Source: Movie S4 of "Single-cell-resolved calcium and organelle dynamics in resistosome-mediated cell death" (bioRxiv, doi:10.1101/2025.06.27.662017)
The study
The authors use a copper-inducible system in Nicotiana benthamiana leaves to switch on a pathogen effector (AVRblb2), which is recognised by the sensor Rpi-blb2 and activates the immune receptor NRC4, and they film what happens inside single living cells.

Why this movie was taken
To compare wild-type NRC4 with a general marker of the cytosol during activation. Leaves transiently express NRC4-GFP and cytosolic mRFP; in these experiments Rpi-blb2 and copper-inducible AVRblb2 are co-expressed (plants probably the nrc2/3/4 knockout, not stated for this movie). Copper was infiltrated about two days after agroinfiltration, and leaf discs were then imaged by confocal microscopy, with the focus generally set near the cell periphery. Three panels of the same field: left, cyt-mRFP (magenta, cytosol); middle, NRC4-GFP (yellow, NRC4 protein); right, merge. The printed clock runs from 00:00:00 to 01:02:00, read as h:min:s, over 351 frames (about 10.6 s apart if evenly spaced). The delay between copper treatment and the first frame is not stated. Scale bar 10 µm.

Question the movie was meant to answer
How do the distribution and movement of NRC4-GFP and of the cytosol marker compare over time after induction, and do the two signals stay together?

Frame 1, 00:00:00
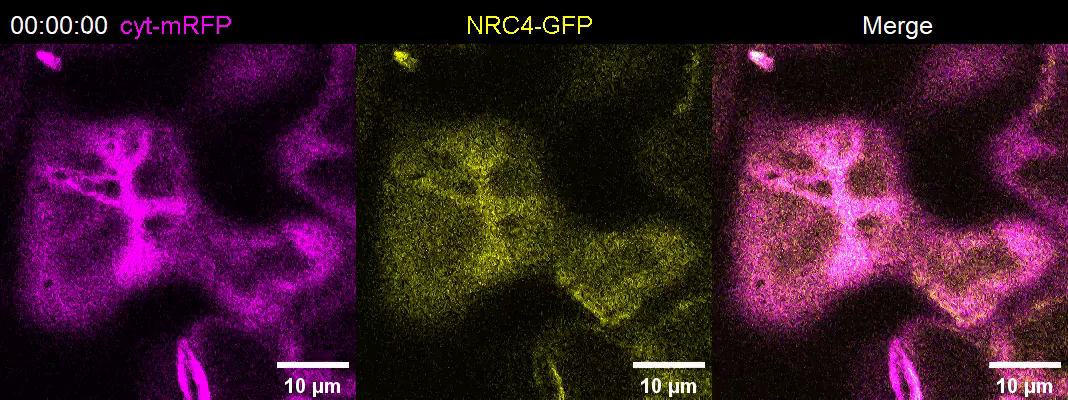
The system is the leaf epidermis, where each lobed pavement cell holds a large vacuole that presses the cytosol into a thin layer beneath the plasma membrane, with thicker strands that carry streaming organelles. The sensor Rpi-blb2 recognises AVRblb2 and signals to the helper receptor NRC4. From other work, activated NRC4 assembles into a resistosome, gathers in puncta at the plasma membrane and drives calcium influx and hypersensitive cell death. Cytosolic mRFP reports where soluble cytoplasm lies, so NRC4-GFP departing from it would point to receptor relocation rather than cytoplasm simply moving.

The central cell still looks organised: its cytosol forms a branched strand system over a fainter cortical layer, with gaps that are probably organelles or vacuole pushing into the focal plane. NRC4 is weak and mostly diffuse, and it follows the same strands, as expected for a largely soluble, resting pool. No clear NRC4 puncta stand out in this cell, although the noisy signal could hide small ones. In the adjoining lobe, NRC4 is relatively stronger along one edge, which may mean membrane association or a different expression ratio between cells. Because the delay after copper is unknown, this state is not necessarily pre-activation.

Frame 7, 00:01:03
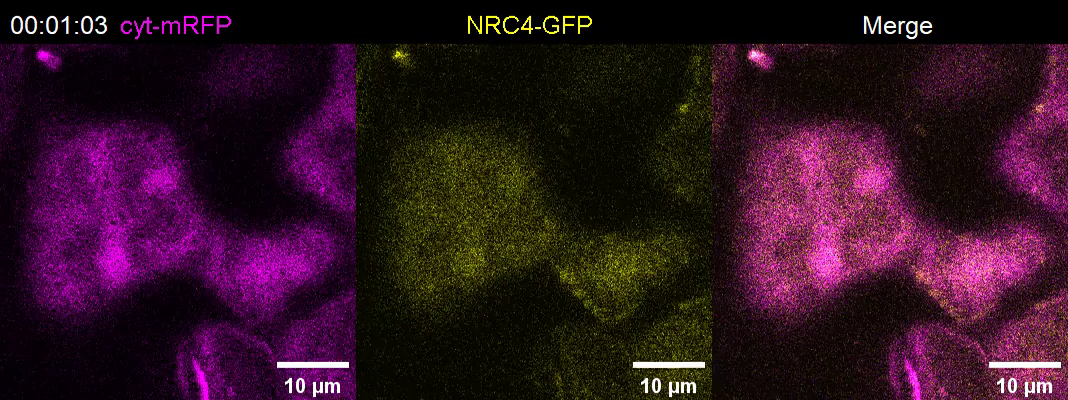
The central cell is still alive and streaming: its cytosol redistributes within tens of seconds, as expected from actin-myosin transport. The branched strands curve into a loop by about 21 s, broaden into a thick arc by 42 s, then give way to a diffuse layer with a few soft patches. The larger gaps reshape and widen between frames, so they are more likely vacuole pressing between strands than rigid organelles; the smallest could still be organelles.

The final loss of strands need not mean they collapsed, because the structure below this cell also changes outline and both signals dim, suggesting the focus moved toward the cortex.

NRC4 follows the loop and arc, so most of it still behaves like a soluble protein carried with the cytoplasm. Along the adjoining lobe's edge, however, NRC4 stays enriched relative to cytosolic mRFP and looks slightly beaded. This persistence strengthens the case for a membrane-associated pool there, although which cell owns that edge, and whether the receptor is activated, remain unclear.

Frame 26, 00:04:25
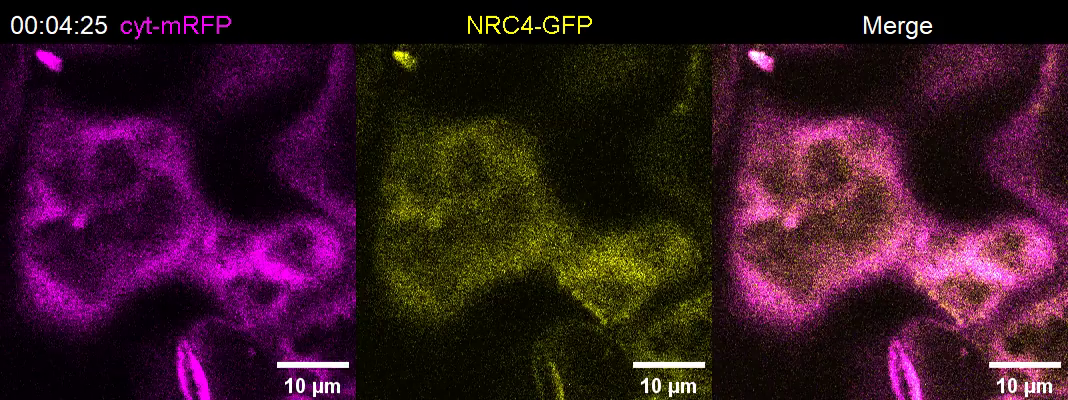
The epidermal cells keep streaming, and their soluble cytoplasm is repeatedly rebuilt. By 01:35 the central cell again has thick strands converging in a V between vacuole-like gaps, so the loss of strands at 01:03 was not a lasting collapse. The strands then blur, and a dense cytosolic patch takes a different position and shape in successive views. By 04:25 cytosolic mRFP lies mainly in a rim and thin bridges around large gaps, probably vacuole. Gaps open in neighbouring cells at the same time, so a slightly deeper focus probably contributes; this is not evidence of vacuole swelling.

NRC4 broadly follows the strands and rim, but is less depleted than mRFP across the gaps. That could reflect a thin cortical or membrane-associated pool, although GFP-channel background could do the same. The adjoining lobe's NRC4-rich edge stays in place while the cytosol beside it rearranges, which favours membrane anchoring. The central cell shows no clear new puncta and no sign of dying.

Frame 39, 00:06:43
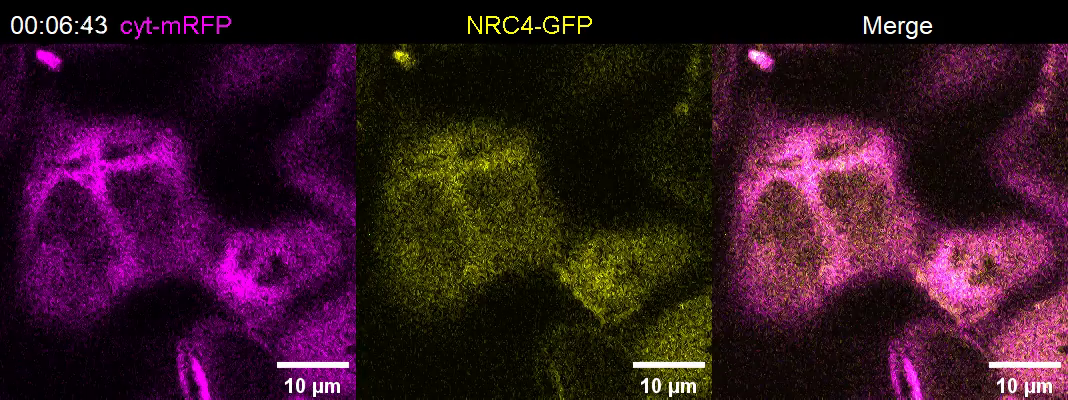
The central cell is still streaming vigorously, gathering cytoplasm into a thick mass and then spreading it back into strands. The large gaps fill with diffuse cytosol by 05:08, so those at 04:25 were not lasting vacuole expansion. The adjoining cell's gaps fill too, which suggests the focus moved partly back toward the cortex. Meanwhile a dense wedge forms near the cell's upper margin, shifts sideways by 06:01 and is gone by 06:22. By 06:43 sharply defined strands cross there, a pattern that fits flow along actin bundles.

NRC4 brightens with mRFP in the wedge, and again in the adjoining lobe's dense strand at 06:22. This points to locally thicker cytoplasm rather than receptor clustering. NRC4 still contrasts less than mRFP between strands and gaps. The darker GFP signal outside the cell argues against uniform detector background alone, but not against cellular autofluorescence.

The lobe's slightly beaded NRC4 edge stays put through all this, still favouring a membrane-associated pool. The central cell shows no clear puncta or sign of death.

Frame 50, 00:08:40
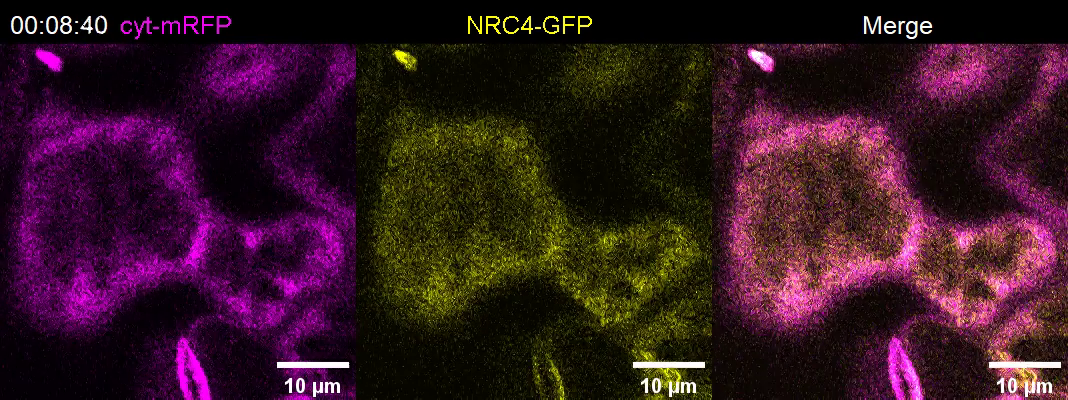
The central cell keeps streaming, rebuilding its cytosolic strands within tens of seconds. The crossed strands become an arc by 07:05 and a broad rim by 07:26. A short thick bundle then appears near the upper margin, and by 08:19 a thin strand forks around a vacuole-like gap. By 08:40 it has gone from view, leaving a peripheral rim. Neighbouring cells' outlines and the lobe's gaps change too, so a deeper focus probably contributes and the open centre is not evidence of vacuole swelling.

NRC4 traces the forked strand closely, showing that much of it is still soluble or carried with the cytoplasm. It remains less depleted than mRFP over the vacuole-like areas.

Cytosol now looks continuous through the neck into the "adjoining" lobe, so both may belong to one pavement cell, though abutting cells could look alike. The lobe's NRC4-rich edge persists to 08:19 but is less distinct at 08:40, probably because focus shifted rather than because the receptor was released. No lasting puncta or signs of death are clear.

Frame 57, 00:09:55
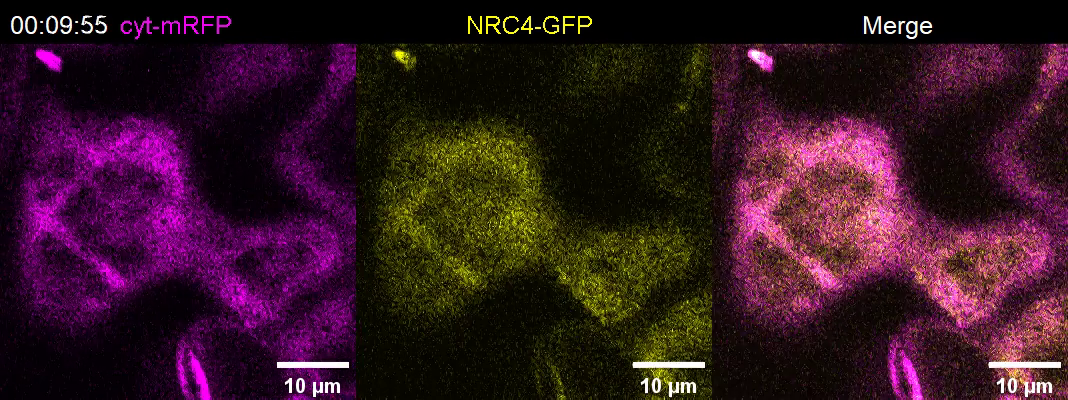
The central cell refills its open middle with streaming cytoplasm, so the peripheral rim at 08:40 was temporary and not a step toward collapse. The rim persists at 08:51, then softens as diffuse strands spread inward by 09:12. By 09:44 cytoplasm forms a broad fan from the neck side, tapering into a strand that curves around a vacuole-like gap. Only about 11 s later, a straighter strand and an arc meet near the opposite margin. Such rapid rebuilding fits active actin-myosin transport, though small focus shifts may add to it.

NRC4 follows the fan and more faintly the new strand, so much of it still moves with the soluble cytoplasm. In the lobe, NRC4 also brightens where mRFP forms a dense, moving patch, which indicates thicker cytoplasm, not clustering. The lobe's NRC4 edge is visible again, supporting a focus change at 08:40, but mRFP is now also strong there, so selective membrane enrichment is less certain at this moment. Cytosol spans the neck without an obvious boundary, favouring a single lobed cell. No lasting puncta are clear.

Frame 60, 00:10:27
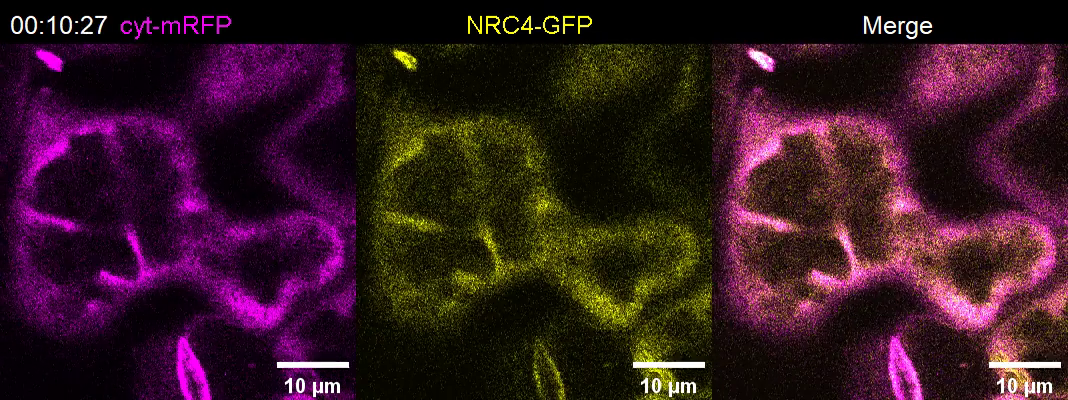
The central cell is remodelling its transvacuolar strands while its cytoplasm withdraws from the imaged plane into a sharply defined rim. The straight strand holds until 10:05 and is kinked at 10:16. By 10:27 only a stub from one margin and a hooked strand from the opposite margin are visible. The strand may have broken, or its middle may have moved out of plane and its ends joined other strands. A broad cytosolic patch beside the neck at 10:16 has also gone from view 11 s later.

The lobe's gap clears at the same time and neighbouring outlines change, so a deeper focus, passing through more vacuole, probably explains much of the opening. Sharp strands argue against collapse.

NRC4 marks the stub, the hook and the lobe's thickened rim, so much of it still accompanies the cytosol. The lobe's beaded edge, visible at 10:05, now merges into a rim where mRFP is equally strong, so membrane enrichment cannot be judged here. NRC4 remains less depleted over the gaps, with no clear new puncta.

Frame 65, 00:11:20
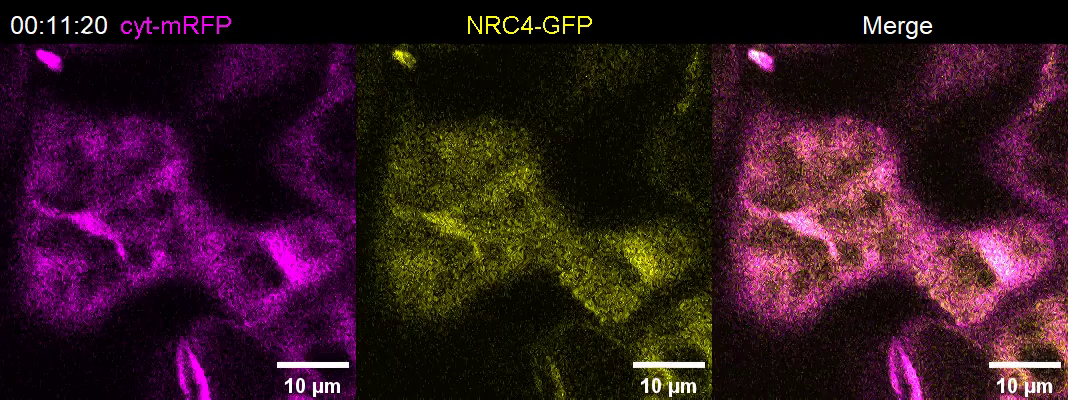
The central cell reconnects its cytoplasm across the vacuole, so the separated strands at 10:27 were not a lasting breakdown. The hook loses its side arm by 10:37 and both stubs persist to 10:48. By 10:59 a strand reaches from one margin most of the way across, and by 11:09 it joins the cytoplasm near the neck, with a short branch at a thickened node. Such thickenings are probably cytoplasm or organelles carried along actin bundles, although tilting of the strand into focus could also contribute.

At 11:20 a mottled cytosolic layer fills the former gaps while neighbouring outlines shift, so the focus probably moved back toward the cortex.

NRC4 accompanies mRFP in the strand and in the lobe's dense moving patch, but stands out less from the surrounding layer. The lobe's beaded NRC4 edge reappears in the same place by 11:09, where mRFP is weak. This restores support for a stable membrane-associated pool; the central cell still shows no clear puncta.

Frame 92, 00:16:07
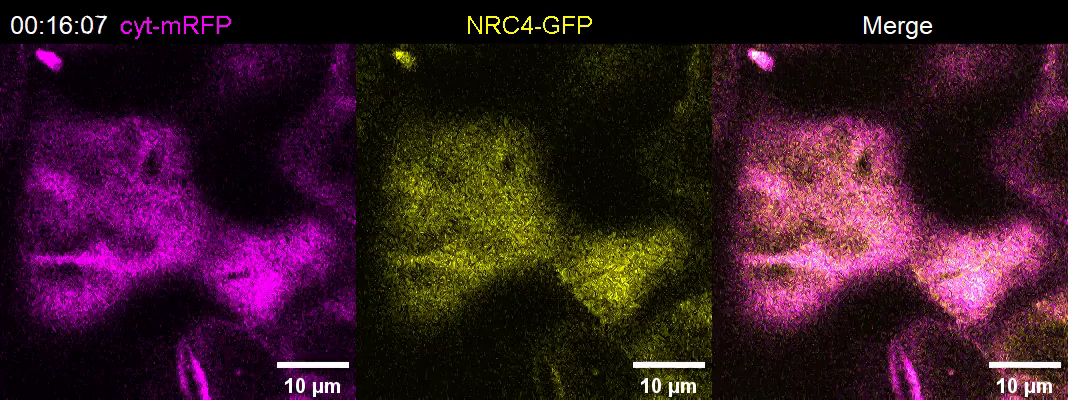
The pavement cell is still streaming vigorously about five minutes later, with cytoplasm shifting between compact strands and a broad layer. Strands converge on a dense node by the neck at 12:02, and a short bundle near the upper margin has replaced it by 12:55. Arcs enclose vacuole-like gaps at 14:31, a broad band runs to the neck at 15:14, and by 16:07 cytosol fills most of the cell and lobe. The lower neighbour shows a hollow rim at 14:31 but only faint signal at 16:07, so focus probably moved deeper and then back toward the cortex; neither the gaps nor the filling need be a vacuole response.

NRC4 follows the bundle, band and filled lobe, so much of it still moves with the cytoplasm. Its brightening in the lobe at 16:07 matches mRFP, arguing against selective recruitment. The lobe's beaded NRC4 edge stays in place through 15:14 and then stands out less beside the dense cytosol. No lasting new puncta or signs of death are clear.

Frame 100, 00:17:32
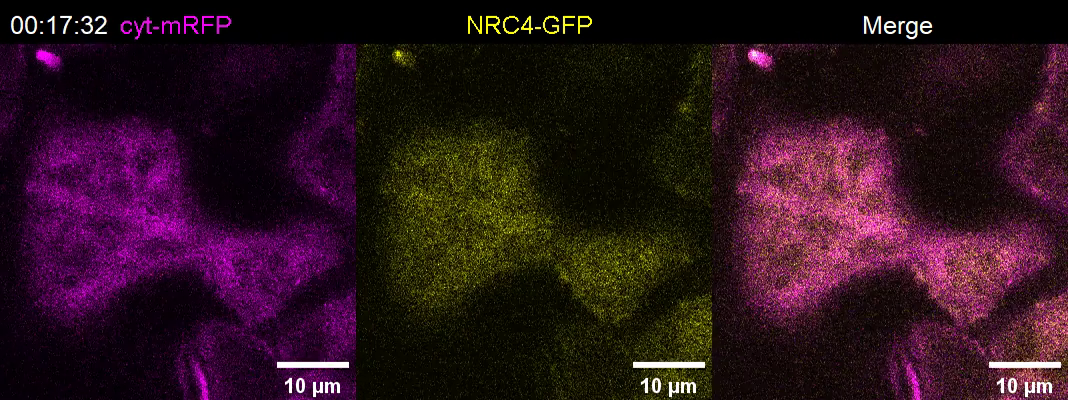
The pavement cell has dispersed its dense cytoplasm into a thinner, mottled cortical layer. In the cell body, the thick strand at 16:07 is replaced by broad bands within about 10 s. From 16:39 the cell mostly shows a fine mesh around small gaps that keep reshaping, probably organelles and vacuole pressing close to the cortex. The lobe changes later: its dense mass shifts, opens around a gap at 16:39, compacts at 16:49, reopens at 17:00, and has thinned by 17:21. That cytoplasm may have streamed through the neck or left the focal plane; the frames do not show which.

NRC4 brightens and fades with mRFP in the lobe, again matching the amount of cytoplasm rather than recruitment. It shows the mesh only weakly and remains less depleted over the gaps. The lobe's beaded NRC4 edge stays in place while the cytosol beside it thins, remaining visible though fainter at 17:32, which supports a membrane-associated pool. No lasting new puncta or collapse are clear.

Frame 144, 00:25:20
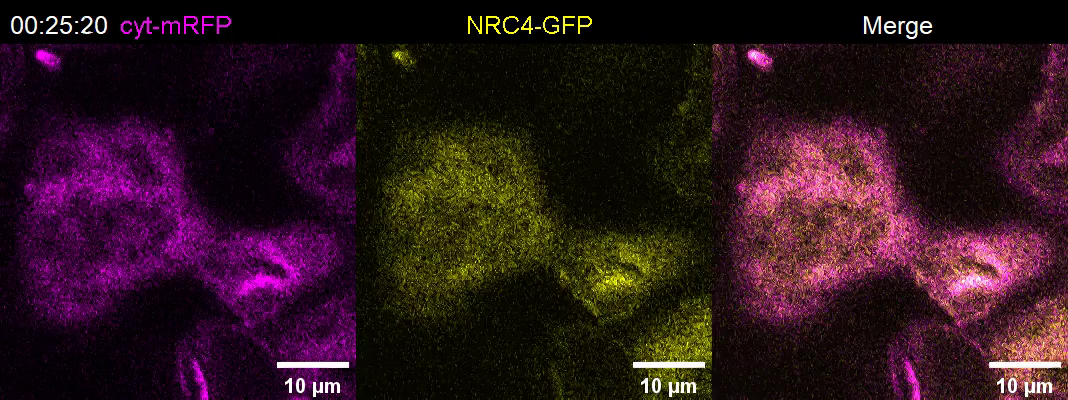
The pavement cell keeps streaming and shows no step toward collapse. By 18:46 its thin layer has given way to a sharp strand running from the far margin to dense cytoplasm at the neck, between vacuole-like gaps. That strand disperses by 20:11, a hollow rim is present at 22:40, and by 25:20 a broad band crosses the cell.

Around 24:05 NRC4 loses about 40% of its signal in the cell body while the average cytosolic mRFP there hardly changes. The immobile bright body fades in both channels, the lower neighbour's mRFP rises instead, and NRC4 has recovered by 25:20, so a focus shift toward or past the outer cortex is more likely than loss of the receptor.

In the lobe, cytoplasm surrounds a gap, then by 25:20 forms two arcs flanking a narrow space, perhaps vacuole or an organelle. NRC4 brightens there with mRFP, so thicker cytoplasm explains it.

NRC4 fills the hollow centre more than mRFP at 22:40 but falls relative to mRFP at 24:05. The two channels evidently respond differently to depth, so this excess cannot yet be assigned to a cortical NRC4 pool or to autofluorescence. The lobe's beaded NRC4 edge fades at 24:05 and returns bead for bead, so a fixed structure lies there; no new puncta are clear.

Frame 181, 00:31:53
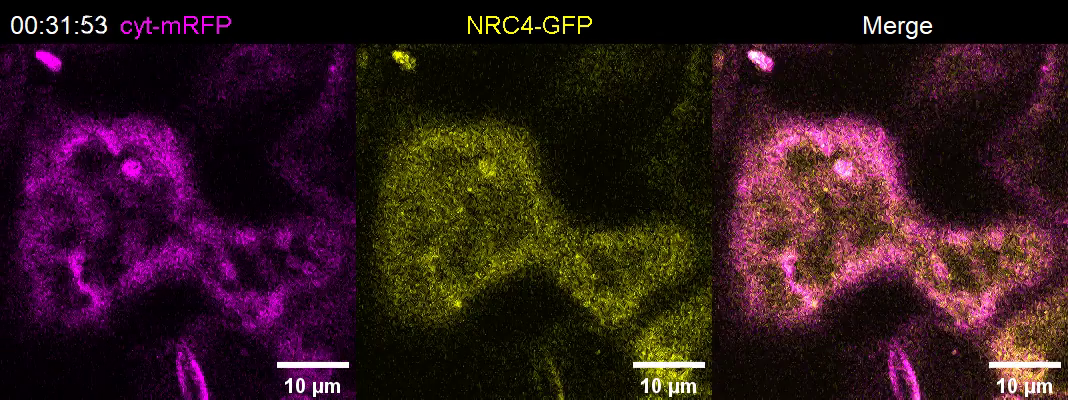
The pavement cell's streaming begins to fail near the end of this interval. Broad bands form and disperse until 27:27. From about 28:42 a dense patch near the lower margin stays in roughly the same place while the cytosol around it still changes, and a gap by the neck persists from 29:45. Only from about 30:45 does the whole layer clearly begin to repeat its pattern over half a minute. Even then dense rounded masses near the upper margin change shape and place every 11 s, so transport is slowed and patchy rather than stopped.

By 31:53 the layer has opened into ragged gaps, leaving a round cytosolic body near the upper margin and a kinked strand where the lower patch lay. Early actin or cytoplasmic disorganisation would fit, although altered neighbouring outlines suggest that deeper focus contributes to the gaps.

Both NRC4 and mRFP brighten until about 30:50, so this is not selective recruitment of the receptor. NRC4 still marks the round body with mRFP, which suggests thick cytoplasm. A few tiny NRC4 spots also appear where mRFP is weak at 31:43 and 31:53, the first candidate puncta in the cell body; only about a third keep their place between these views, so most cannot yet be told from noise. NRC4 remains less depleted over the gaps, and the lobe's beaded edge is now indistinct.

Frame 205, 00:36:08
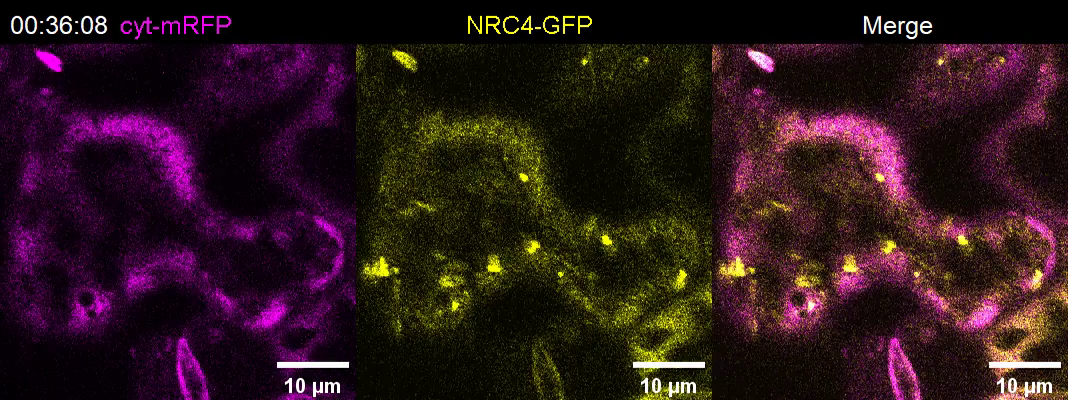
The pavement cell's streaming stops abruptly, and NRC4 then condenses out of its soluble distribution into stable puncta, consistent with activation and resistosome clustering. Two dense rounded masses near the upper margin still change shape and place between 32:04 and 32:14, then merge into the rim. From about 32:25 to 32:35 the gaps, the rim and a cytosolic ring near the lower margin repeat almost unchanged, so actin-myosin transport has failed within about half a minute. Calcium influx could do this, but is not measured here.

One NRC4 spot is fixed beside the upper-right margin from about 32:25, where the dense masses merged. Many small ones dot the cell body by 33:18. Clusters at the neck, the lower margin and the lobe rise mainly between 33:40 and 35:00, some irregular or ring-like, and by about 35:15 NRC4 also marks a thin line from the neck into the lobe. Most clusters therefore grow one to two minutes after arrest, although the deeper focus around 32:15 to 32:45 could hide earlier ones. Most lack a matching mRFP increase, so thicker cytoplasm cannot explain them. Membrane attachment is likely, but this view cannot show which membrane; the rings may surround organelles or be merging puncta.

By 36:08 diffuse NRC4 and central mRFP have both dimmed while rims sharpen, so deeper focus may add to NRC4 depletion. The cell keeps its outline and cytosolic mRFP, with no clear rupture. A few spots also appear in the upper neighbour.

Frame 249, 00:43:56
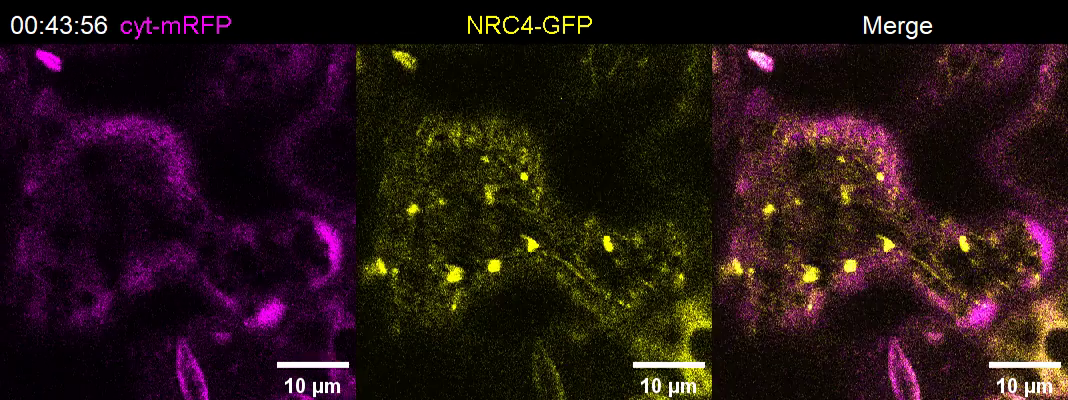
NRC4 has separated further from the soluble cytoplasm, and its clusters are now largely fixed. Spots at the upper-right margin, the neck and the lobe hold their places for nearly eight minutes. A loose group near the lower margin becomes a compact cluster by 38:47, and faint specks in the middle of the cell become a bright compact cluster by about 40:45, suggesting that smaller assemblies coalesce. Other spots come and go as the focus drifts and cannot be counted as new or lost.

NRC4 also marks thin lines from the neck into the lobe and short stripes along the upper margin, mostly absent from mRFP. They fade and return in place, so they are probably persistent cortical structures. They could follow cytoskeleton, ER or membrane folds; no marker here distinguishes these. The upper neighbour shows similar fixed spots and lines. The lower neighbour, where NRC4 stays diffuse, keeps rebuilding its strands, so arrest is a state of individual cells and not of the whole leaf disc.

Soluble cytosol thins in the cell body: at matching cortical focus mRFP falls by about a quarter between 38:16 and 44:17, and NRC4 by about a tenth, though bleaching may contribute. Meanwhile a thin mRFP rim at the lobe tip thickens between about 41:50 and 43:15 from roughly 1.3 to 2 µm and nearly doubles in brightness, without a matching NRC4 gain. Cytosol poor in soluble NRC4 may be pooling there, or a nucleus, which mRFP can enter, may have come into place. Streaming has not recovered in this cell, but the retained outline and mRFP argue against rupture.

